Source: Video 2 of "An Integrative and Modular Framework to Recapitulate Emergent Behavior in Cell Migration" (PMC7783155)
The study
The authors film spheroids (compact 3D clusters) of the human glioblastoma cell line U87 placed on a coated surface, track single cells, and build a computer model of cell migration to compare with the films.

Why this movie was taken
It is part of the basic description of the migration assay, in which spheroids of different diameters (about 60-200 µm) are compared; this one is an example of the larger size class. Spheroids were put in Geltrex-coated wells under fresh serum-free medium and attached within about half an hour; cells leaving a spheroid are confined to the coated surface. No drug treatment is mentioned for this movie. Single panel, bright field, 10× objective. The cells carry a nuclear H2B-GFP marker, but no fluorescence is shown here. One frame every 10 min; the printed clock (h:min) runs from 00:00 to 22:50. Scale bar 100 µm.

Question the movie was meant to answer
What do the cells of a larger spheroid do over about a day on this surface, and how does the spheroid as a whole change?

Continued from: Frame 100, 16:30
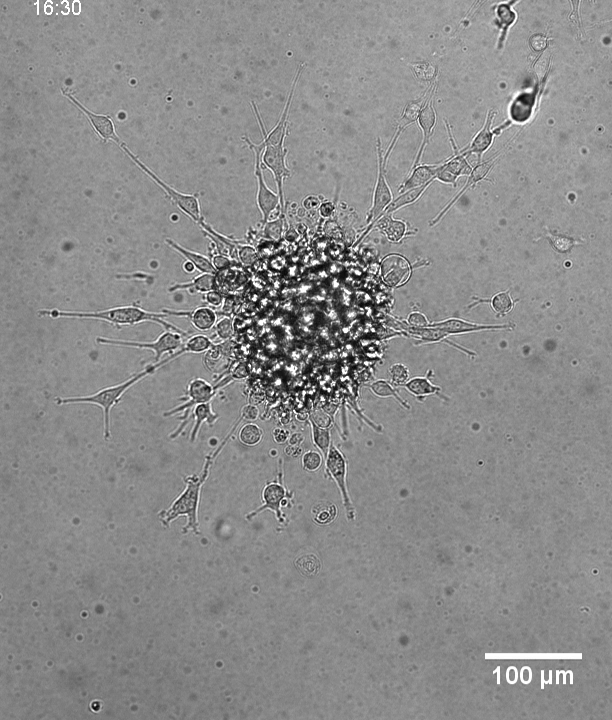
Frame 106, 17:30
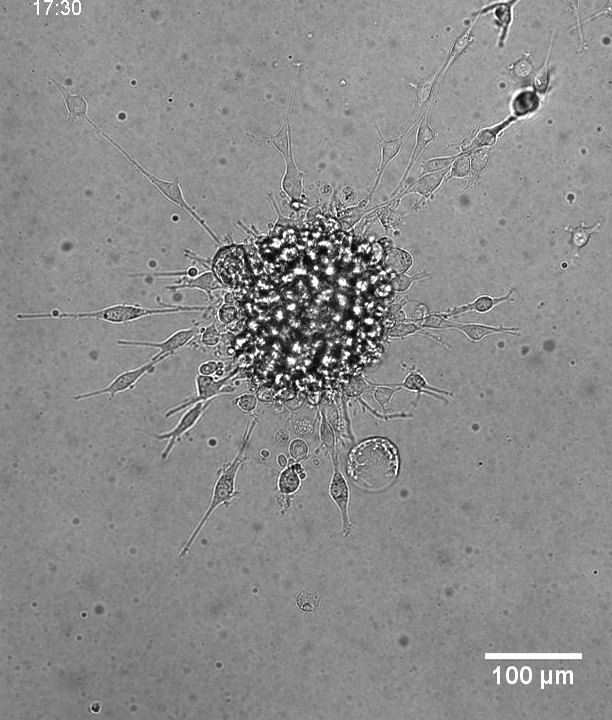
Gains and retreats continue together around the spheroid, but large swollen bodies suggest that some cells are also degenerating. A loose, clear body about 50 µm across, lined with granules, appeared beside the lower edge by 16:40 and shifted position repeatedly. It may be an osmotically swollen dying cell or a detached blister; a similar vacuolated body at the upper-left rim has enlarged. The lower-edge branched cell drew in its arms and rounded about 20 µm nearer the core, so withholding the label "free" was sound.

The upper-left leader and follower advanced another 25-35 µm, still linked, while the left leader's tip gained about 25 µm with its body almost still. The lower-left spindle merged its forked front into one long process as its body slid back along its tether. The top cell's body also fell back, yet its front held.

Inward traffic persists: the right-hand outsider now reaches the rim cells by a process, and a second upper-right chain extends to the field edge. The core keeps its width.

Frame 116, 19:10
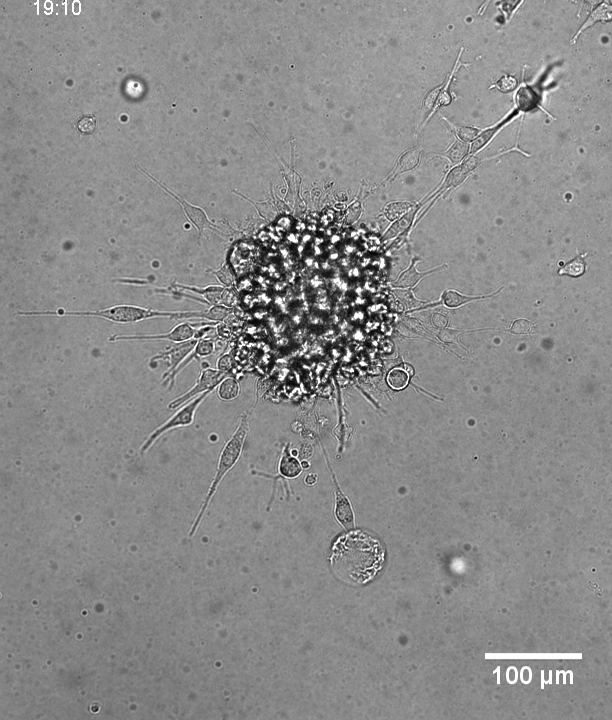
Around the left and top of the spheroid retraction now outweighs advance, as if front grip is failing in several leaders at once. The upper-left leader lost its front process and rounded by 17:50, but stayed roped to its follower; both were drawn back, and the rope parted only between 18:50 and 19:00. The follower slid about 35 µm toward the core in all. A speck beside it moved 10-15 µm the same way, so part of this slide was the contracting coat carrying the cell. The leader is probably free, but not migrating. A left-flank spindle lost its long front by about 18:00 and its body fell back some 50 µm; the top cell's process shortened by roughly 75 µm into a fan of short fingers. The lower-left spindle's body withdrew about 35-40 µm.

The right flank runs the other way: its leader's body slid about 45 µm outward to its own front, drawing out a long thin rear link, while the outsider above it moved about 35 µm inward along the process it had placed on the rim. The left leader kept its anchored tip, and the lower-edge spindle advanced about 20 µm.

At the upper right, one chain's outer link was lost by 18:20, while the neighbouring chain gathered into a thicker cord at the rim by 18:50. The large swollen body jumps back and forth between frames, so it is drifting unattached, which fits debris or a dying cell. The core is now a little larger, about 170 by 190 µm.

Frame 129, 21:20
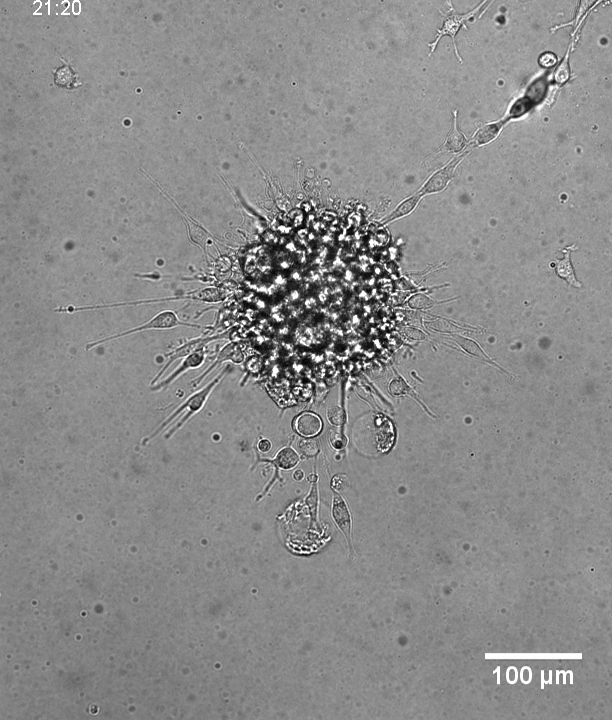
Around the spheroid, tethers are winning over front grip, while traction has gathered the upper-right cells into one taut file reaching the field edge. The parallel chain broke up: its inner cell fell back toward the rim by 19:50 and its outer cells moved about 75 µm away. Cell-cell links here probably carry contractile load, which straightens the surviving chain.

The left leader's body slid about 85 µm inward while its tip withdrew only about 40 µm, so its rear link probably pulled harder than its front. A speck close to that process moved about 10 µm inward, so the coat explains only a small part. The lower-left spindle lost its long front after 19:30 and withdrew toward the core by 20:20, ending its tethered exit. The right leader gave back its recent advance, and the neighbouring outsider moved about 30 µm farther inward.

The freed upper-left leader, stationary when last described, spread short fingers and then jumped outward, mostly between 20:40 and 21:00. Several swollen bodies now drift below, and a granular lobe has persisted on the lower rim since about 20:20, perhaps degenerating cells.

The coat's inward flow has slowed to about 1-2 µm per hour on most sides, so pulling and matrix resistance may be nearing balance. The core has widened to roughly 180 by 200 µm, by spreading, growth or uptake of cells, which bright field cannot separate.

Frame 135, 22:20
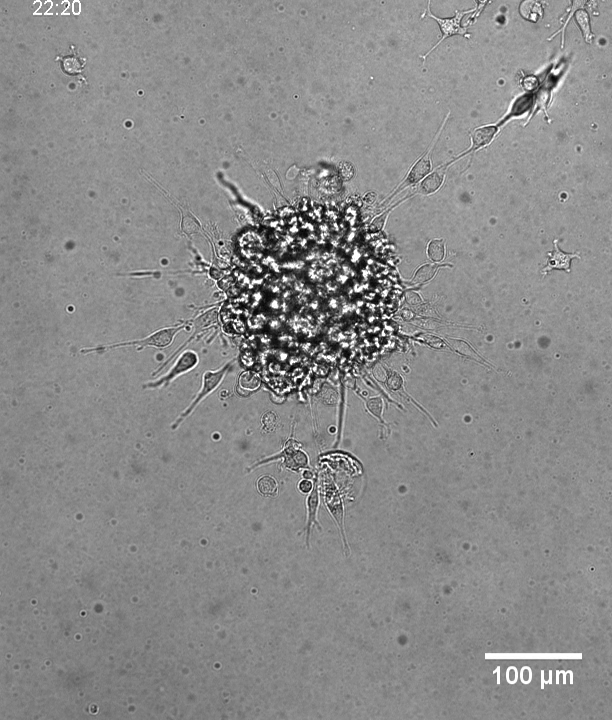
The spheroid ends nearly a day on Geltrex as a cohesive mass with radial spindles that keep probing and failing. The left leader's long anchored process was gone by 21:30, and its cell is most likely the short-fingered one at the rim by 21:50. Adhesion failure under contraction would explain so abrupt a loss. A two-pronged spindle on the lower-left flank fell back about 30 µm, whereas its compact neighbour has lost any visible tail and may be releasing, though hidden tethers have misled me before.

The upper-right file lost its link to the field edge by about 21:30, yet its inner cells barely recoiled. That weakens my view that this outer link carried much load; adhesion to the coat probably holds each cell. A cell beside the file slid about 45 µm inward, so traffic toward the spheroid persists.

The freed upper-left cell only re-fingered, with little travel. The swollen bodies still drift. The coat has almost stopped moving, with most specks shifting 2 µm or less, so these cell retreats are the cells' own and the earlier contraction is being held, not released. The core stays at about 180 by 200 µm: the few cells exchanged or lost have neither flattened it into a sheet nor dispersed it.

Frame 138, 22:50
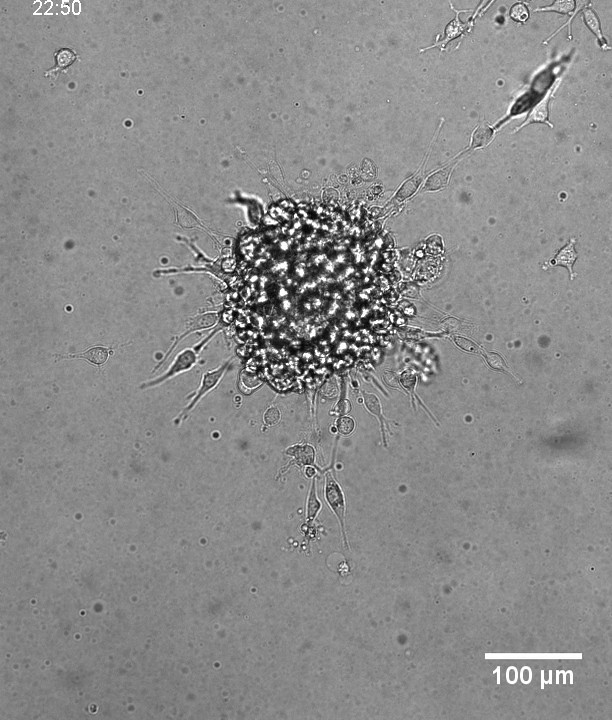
In its final half hour the spheroid sheds one clear escapee from the left flank. This spindle, tethered and stretched at 22:20, crept about 20 µm outward by 22:30, then jumped some 45 µm by 22:40 as its rear link vanished. It ended compact and separate, with a short front process. Such a jump suggests that the tether held contractile tension and that rear release let the body spring toward its gripping tip; the coat beneath did not move, so the jump is the cell's own.

Its compact neighbour again shows a rear strand to the rim by 22:40, so my suggestion that it was releasing was premature. The right-hand file advanced about 30 µm, still linked, while a process on the upper left flank and the thick upper-left one each shortened by roughly 30-40 µm. The lower branched cell also lost its long arm.

The core ends at about 180 by 200 µm, larger than at the start but still multilayered. Over this day a larger spheroid acts as a persistent reservoir that also pulls its matrix inward: separate cells and short files leave or return, without a spreading sheet, probably as matrix grip and cell links compete.

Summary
U87 cells cohere in the spheroid while rim cells grip the Geltrex, probably through integrins, and pull with actomyosin. At 00:00 the cluster was compact and nearly round. Separate radial processes appeared by 01:30, and bodies followed from about 05:00. From the first hours specks in the coat streamed toward the spheroid from all sides, about 6-7 µm per hour at 220-270 µm from its centre until about 07:20, then slowing and almost stopping by 21:20. Specks that began 270-310 µm away came 95-105 µm nearer, so the spheroid contracted its matrix strongly. A cell left only when its front grip outlasted its rear link, as at the upper right (07:00-07:10), lower left (11:40-11:50) and left flank (22:30-22:40); the upper-left leader instead came free when its rope parted (18:50-19:00) after its front had failed. When the front failed first, the cell usually recoiled, as on the left around 09:00, then often re-extended. Leaders and followers formed files, longest near 16:30, while outside cells moved in and bridged to the upper-right rim. From 17:30 retraction outweighed advance on the left and top. Some swollen or granular bodies were probably dying cells. The core kept its width of about 155-160 µm until about 16:30, then enlarged to roughly 180 by 200 µm.

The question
Partly answered. Cells of this larger spheroid left in many directions, as individuals or short files and never as a continuous sheet; most stayed tethered or fell back, and about four clearly detached. Compare 00:00 (smooth rim), 08:30 and 12:40 (radial spindles, first escapees), 16:30 (longest files) and 22:50 (two free cells left and upper left of a persistent core). The spheroid as a whole kept its cohesive, multilayered mass, enlarged modestly late on, and drew the coat inward. Cells leaving it therefore moved against an incoming matrix, and their outward progress over the coat exceeds what their position alone shows. In the companion film of a smaller spheroid, specks at a similar distance moved inward only about 1 µm per hour in the first 7.5 h and the cluster largely dispersed, which fits weaker collective pulling, though two films cannot prove a size effect. Bright field cannot show height, cell number or divisions, so growth, flattening and uptake of cells remain unseparated.

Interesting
1. The spheroid contracts the coat over distances greater than its own diameter. The radial flow is clear: specks on opposite sides move in opposite directions, so stage drift cannot produce it. Its cause is inferred. U87 spheroids in collagen likewise pull surrounding matrix inward (PMC7192581), and spheroid surface tension can add to cell traction (PMC11069407). Embed beads in the coat, inhibit myosin or integrins, and look for elastic rebound.

2. Outside cells repeatedly moved to the rim and bridged to it. Single moves of 35-65 µm in about an hour exceed the coat's local flow of a few µm per hour, so they are mostly the cells' own, but the coat adds to slow approaches. Attraction, guidance along processes or alignment by the strained matrix could each explain them. Compare approach rates, after subtracting bead motion, with those toward fixed spheroids.

3. Thin tethers decide many exits. The left-flank cell jumped about 45 µm as its link vanished, but the lower-left cell and upper-right file barely moved, so links probably carry unequal tension. The core's centre also shifted about 75 µm toward the top flank, mostly after 10:00, while specks above it moved the opposite way; uneven rim traction, perhaps through the upper-right file, may have towed it. Laser-cut tethers and files, and track H2B-GFP nuclei in depth.

